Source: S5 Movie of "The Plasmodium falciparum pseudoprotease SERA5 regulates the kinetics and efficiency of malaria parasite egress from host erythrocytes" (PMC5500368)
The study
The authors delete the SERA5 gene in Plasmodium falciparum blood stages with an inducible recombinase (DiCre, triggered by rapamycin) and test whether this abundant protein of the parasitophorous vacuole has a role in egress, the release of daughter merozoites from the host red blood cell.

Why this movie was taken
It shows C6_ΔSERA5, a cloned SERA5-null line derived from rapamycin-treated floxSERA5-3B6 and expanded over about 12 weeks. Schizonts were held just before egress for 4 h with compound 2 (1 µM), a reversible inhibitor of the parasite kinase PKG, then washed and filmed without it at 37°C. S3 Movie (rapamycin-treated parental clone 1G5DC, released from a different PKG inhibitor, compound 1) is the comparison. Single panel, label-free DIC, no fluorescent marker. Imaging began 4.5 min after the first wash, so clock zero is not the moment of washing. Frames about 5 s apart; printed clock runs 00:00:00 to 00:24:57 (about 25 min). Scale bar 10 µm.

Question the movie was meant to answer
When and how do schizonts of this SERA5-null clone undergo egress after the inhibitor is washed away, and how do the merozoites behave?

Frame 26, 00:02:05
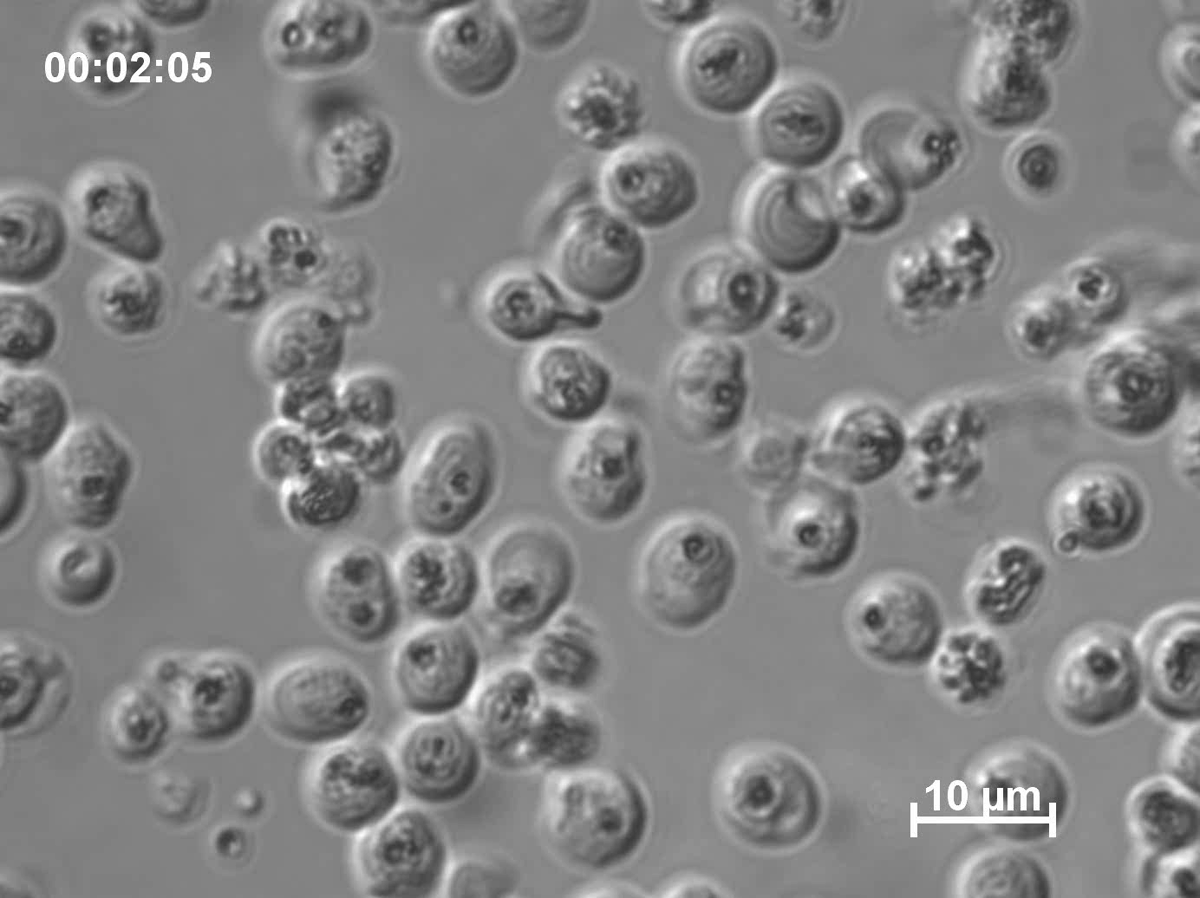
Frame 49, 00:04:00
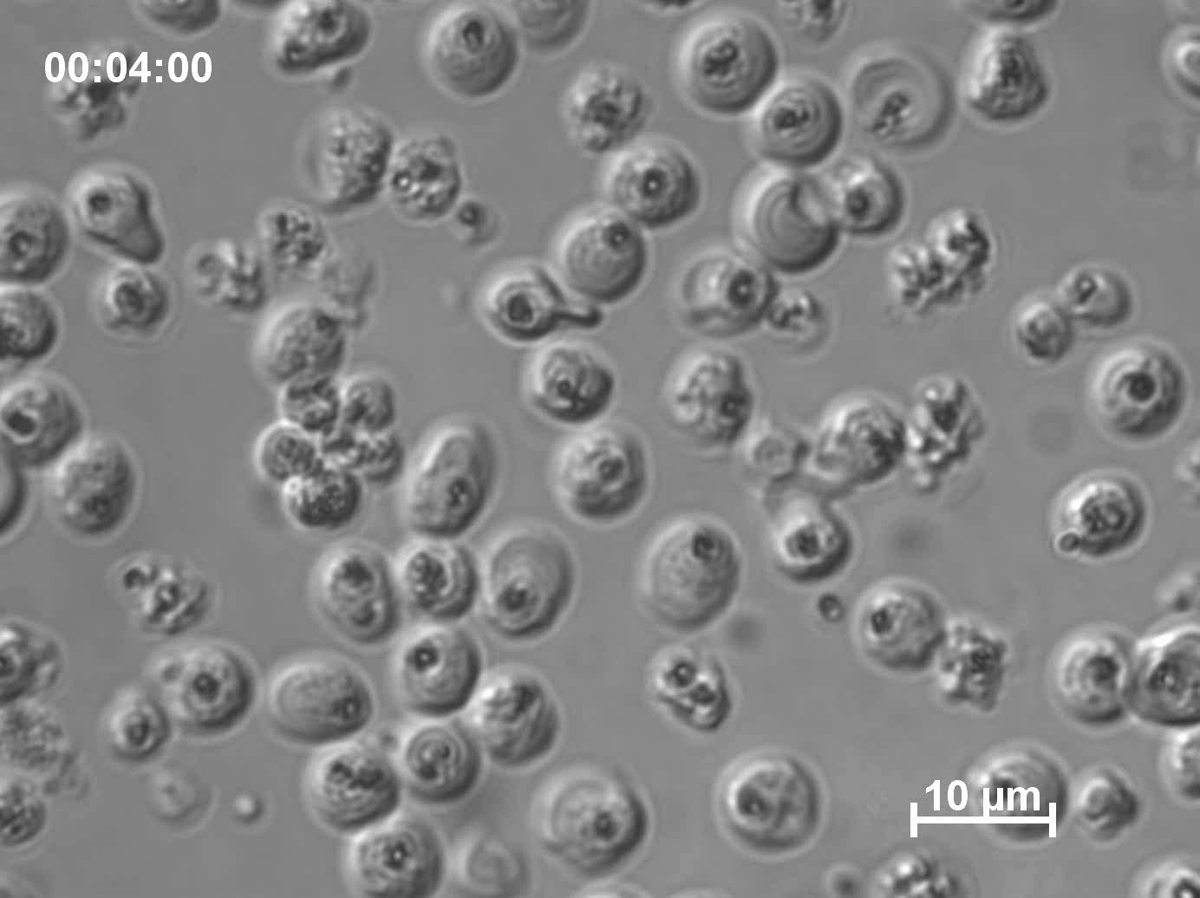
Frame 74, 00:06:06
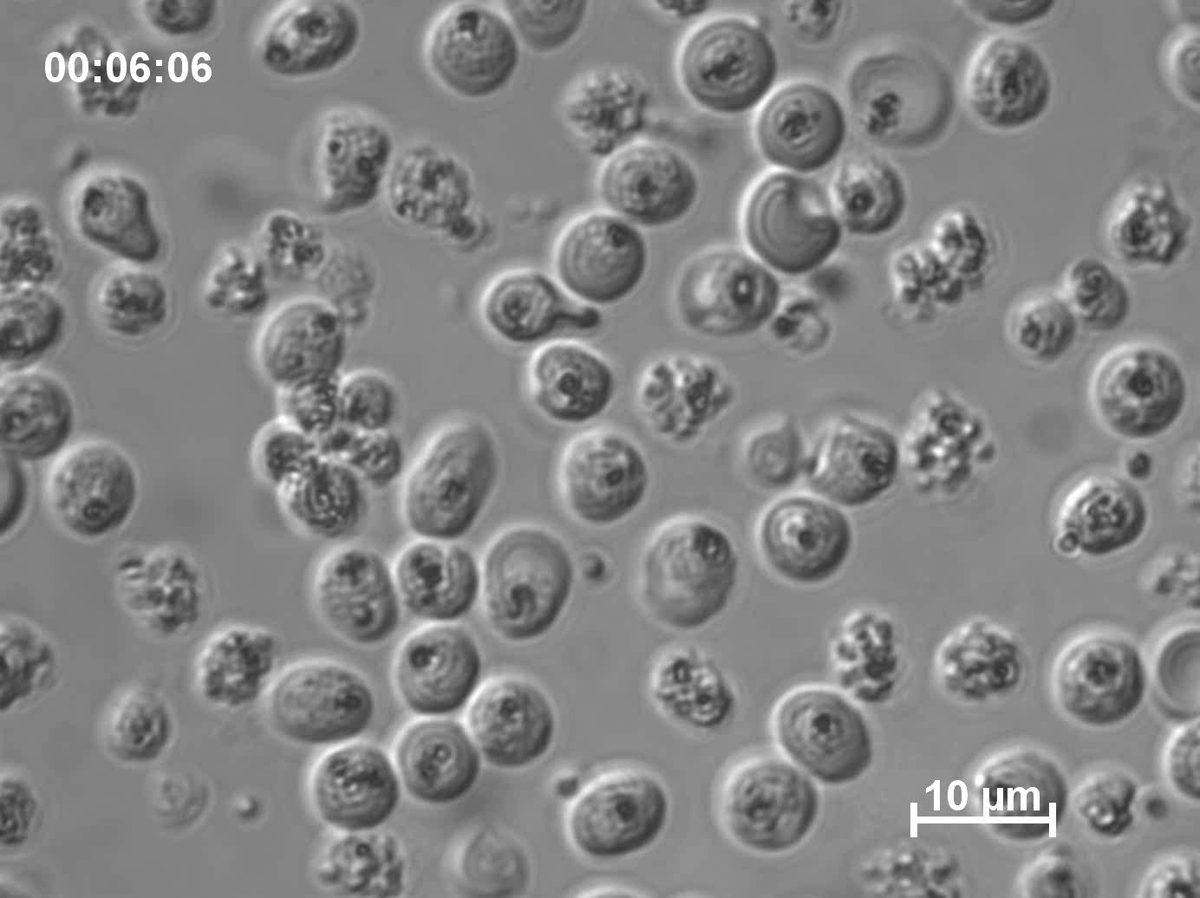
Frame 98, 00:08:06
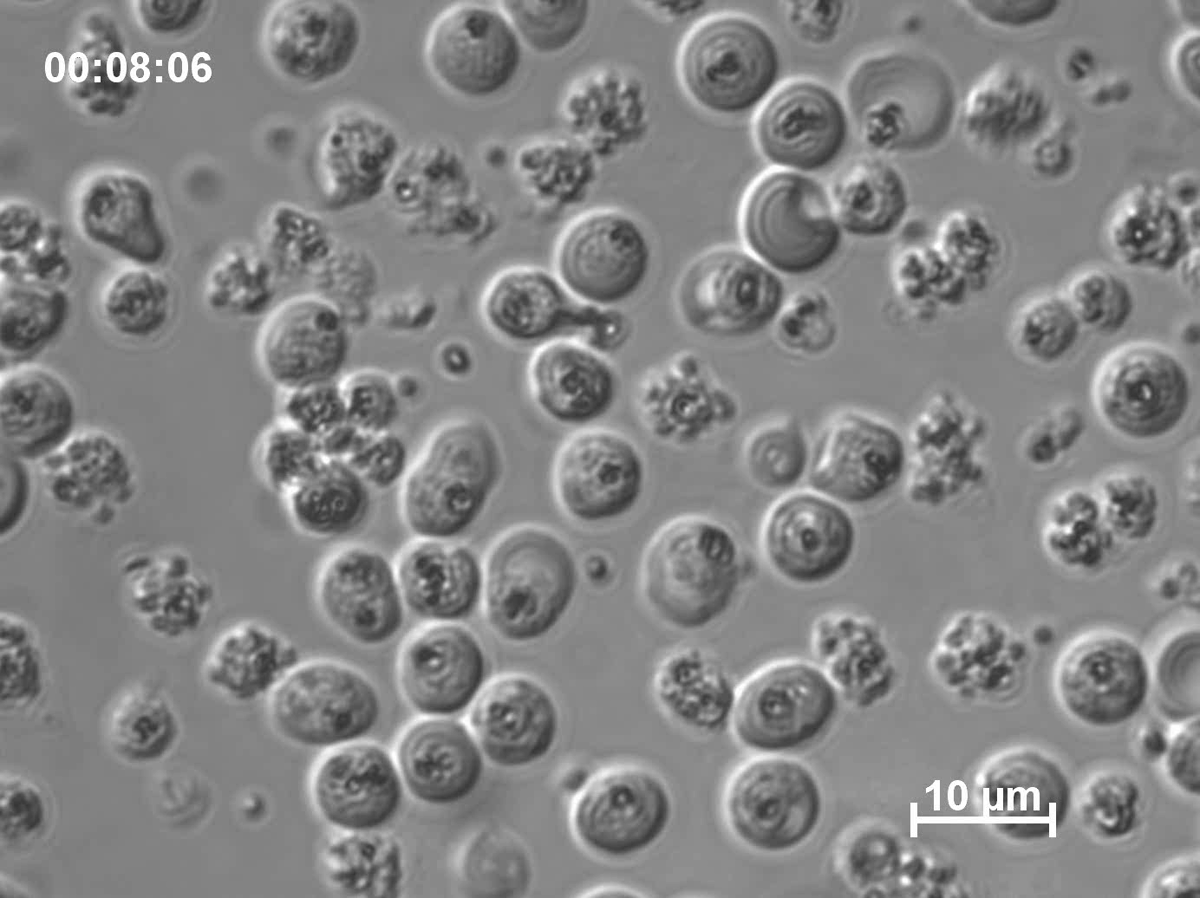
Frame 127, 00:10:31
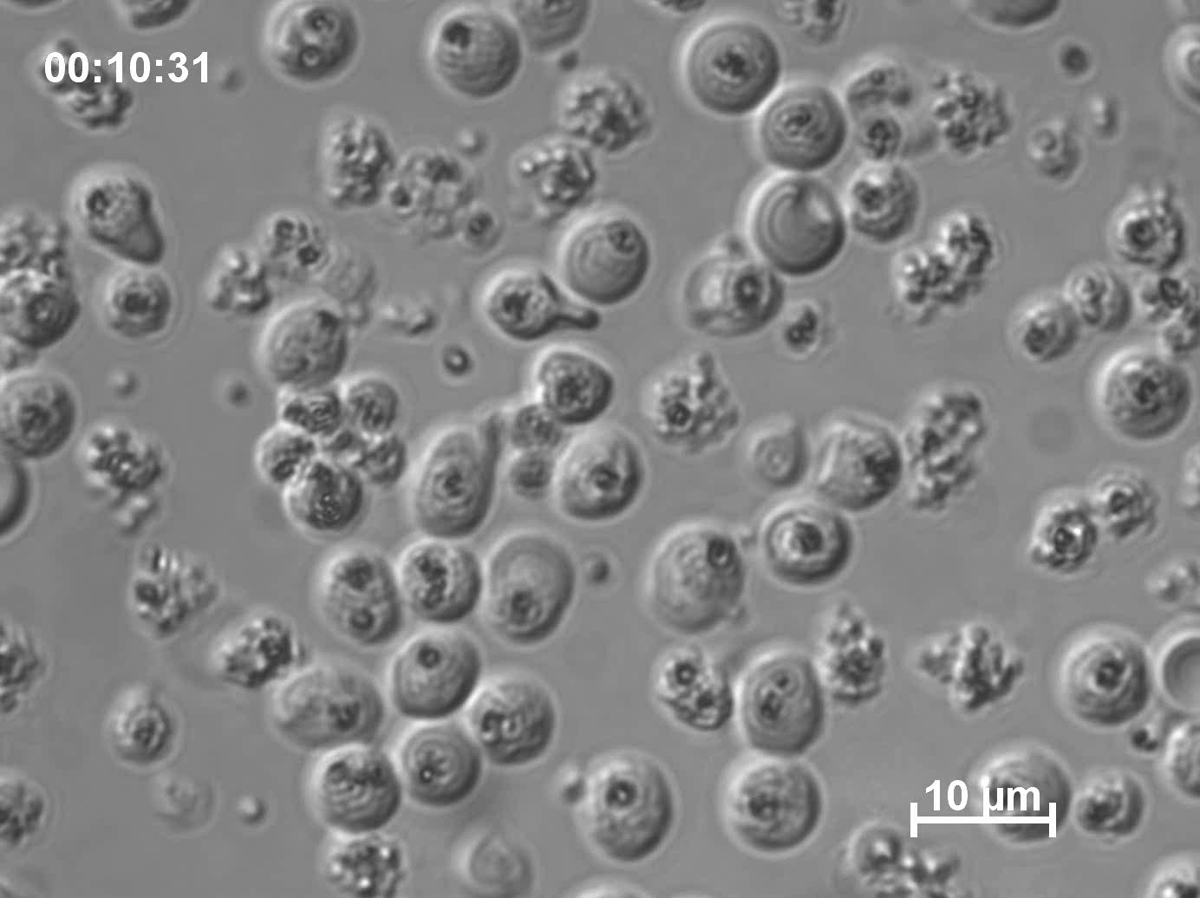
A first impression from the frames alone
Host envelope usually goes in one step, with no lasting stage of merozoites loose inside an intact host cell. Seen: most schizonts go from a smooth or coarse enclosed cell to a bare, cohesive merozoite cluster within one 5 s step; my notes record only one with merozoites standing out inside a persisting rim (about 15 s before 00:04:35). Known: the PV membrane normally breaks before the red cell membrane. Inference: without SERA5 the two ruptures may fall almost together, or the host membrane may go before the PV membrane has fully opened, which would also explain the clumping. Compound 2 or weak DIC contrast could hide a short stage.

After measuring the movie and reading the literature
One-step host cell rupture is not SERA5-specific
In this movie of malaria parasites lacking SERA5, 8 of 12 followed host cells went from enclosed to bare cluster between two frames 5 seconds apart, but in a matched movie this happened in about 3 of 9 cells both with and without SERA5, so it cannot be put down to loss of SERA5.

First, what could not be tested: none of these movies marks the vacuole membrane, so the delay between vacuole and host-cell rupture was not measured. The first reader's reading needs that delay to be shorter in SERA5-null cells than in controls. The nearest available test, visible stage length in DIC, came out against it where null and control are shown together.

Normally the parasite opens its vacuole membrane first and the red-cell membrane moments later; between the two, merozoites should be seen loose inside a round host cell. The reader saw little of that stage in null clone C6 and proposed that the ruptures nearly coincide or are reversed.

The appearance is real. The named cell is enclosed in frame 51 and bare in 52. Of 12 schizonts followed, 8 change in one 5 s step and 4 have one intermediate frame. Yet 3 of 12, the named cell included, were lumpy inside an intact outline for about a minute or more, though motionless.

Controls do not support the inference. In S1, read by eye, the stage is visible in about 6 of 9 null and 6 of 9 mock cells, and rupture is one-step in about 3 of 9 of each. In S9 one complemented cell goes from intact to scattered in one frame, the outcome the reader named as refuting.

Some measurements go the other way. S4, another null clone, is one-step in 4 of 5 readable events; with S5 that makes 12 of 17. Two S3 control cells were staged for about 20 s and 60 s, though S3 used another inhibitor. In S9 two complemented cells show distinct merozoites before bursting and one dim neighbour does not.

The paper states that vacuole rupture came shortly before host rupture in many cells of both genotypes. With E64, a null cell opens its vacuole inside an intact host cell at unchanged times (S4 Fig), and the model puts the SERA5-dependent lag earlier, before rounding-up (Fig 8). S2 Fig was not opened.

My conclusion (inference, about 65%): the stage is brief and variable with or without SERA5, and slow label-free imaging often misses it. A shortened interval in the two expanded clones stays possible (about 10%). Counts are small and unblinded, and optics differ between movies. A vacuole-membrane reporter imaged faster would settle it; one exists (PMC13183284), and two searches surfaced no use in SERA5-null parasites.

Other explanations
1. Loss of SERA5 makes the two ruptures nearly coincide (reader's reading). For: S4 and S5 one-step 12 of 17; S3 control 0 of 2; S9 two positive cells versus one dim cell as above. Against: S1 null and mock match (3 of 9 each); the paper reports the stage in both genotypes. About 15%.
2. Host membrane goes before the PV membrane opens. For: cohesive clusters. Against: individual merozoites stand out and move in the clusters; the S9 dim cell leaves an empty round ghost, though DIC cannot say which membrane it is; the paper infers both membranes ruptured. Not directly tested here. About 5%.
3. A feature of the two long-expanded clones or their imaging (swelling, focus, adaptation) rather than of SERA5 loss. For: S4 and S5 differ from freshly excised S1 null. Against: S1 has other magnification and contrast, so the comparison is loose. About 15%.
4. Splice or dropped frames. Ruptures are spread over frames 52-248, and most do not coincide with a global jump; frame 51 does have a modest rise in global difference next to the named cell's event at 52. Unlikely.

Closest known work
Nearest, PMC5500368 (opened, passages and figures): same parasites and movies; reports PVM rupture shortly before host rupture in both genotypes. What is left as new: only the counts per movie given here.
PMC13183284 (opened, passages): a live EXP2 marker shows the PVM rupturing at one site, then red-cell rupture; not SERA5 mutants.
PMC11731718 (search abstract only): ordered rounding-up, PVM disruption, red-cell rupture; PP1.
PMC8167364 (search abstract only): SERA6 and MSA180 in red-cell rupture.

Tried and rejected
A whole-field texture-step detector gave about 2,000 peaks in the main movie, mostly drifting cells, and was dropped. One script printed nothing, one ran out of memory, one crashed. Grid-wise decorrelation gave too many peaks. Silhouette overlap did not separate staged from one-step cells. Stage calls therefore rest on strips read by eye; off-centre, empty or duplicate strips were excluded, so the samples are not complete or random.

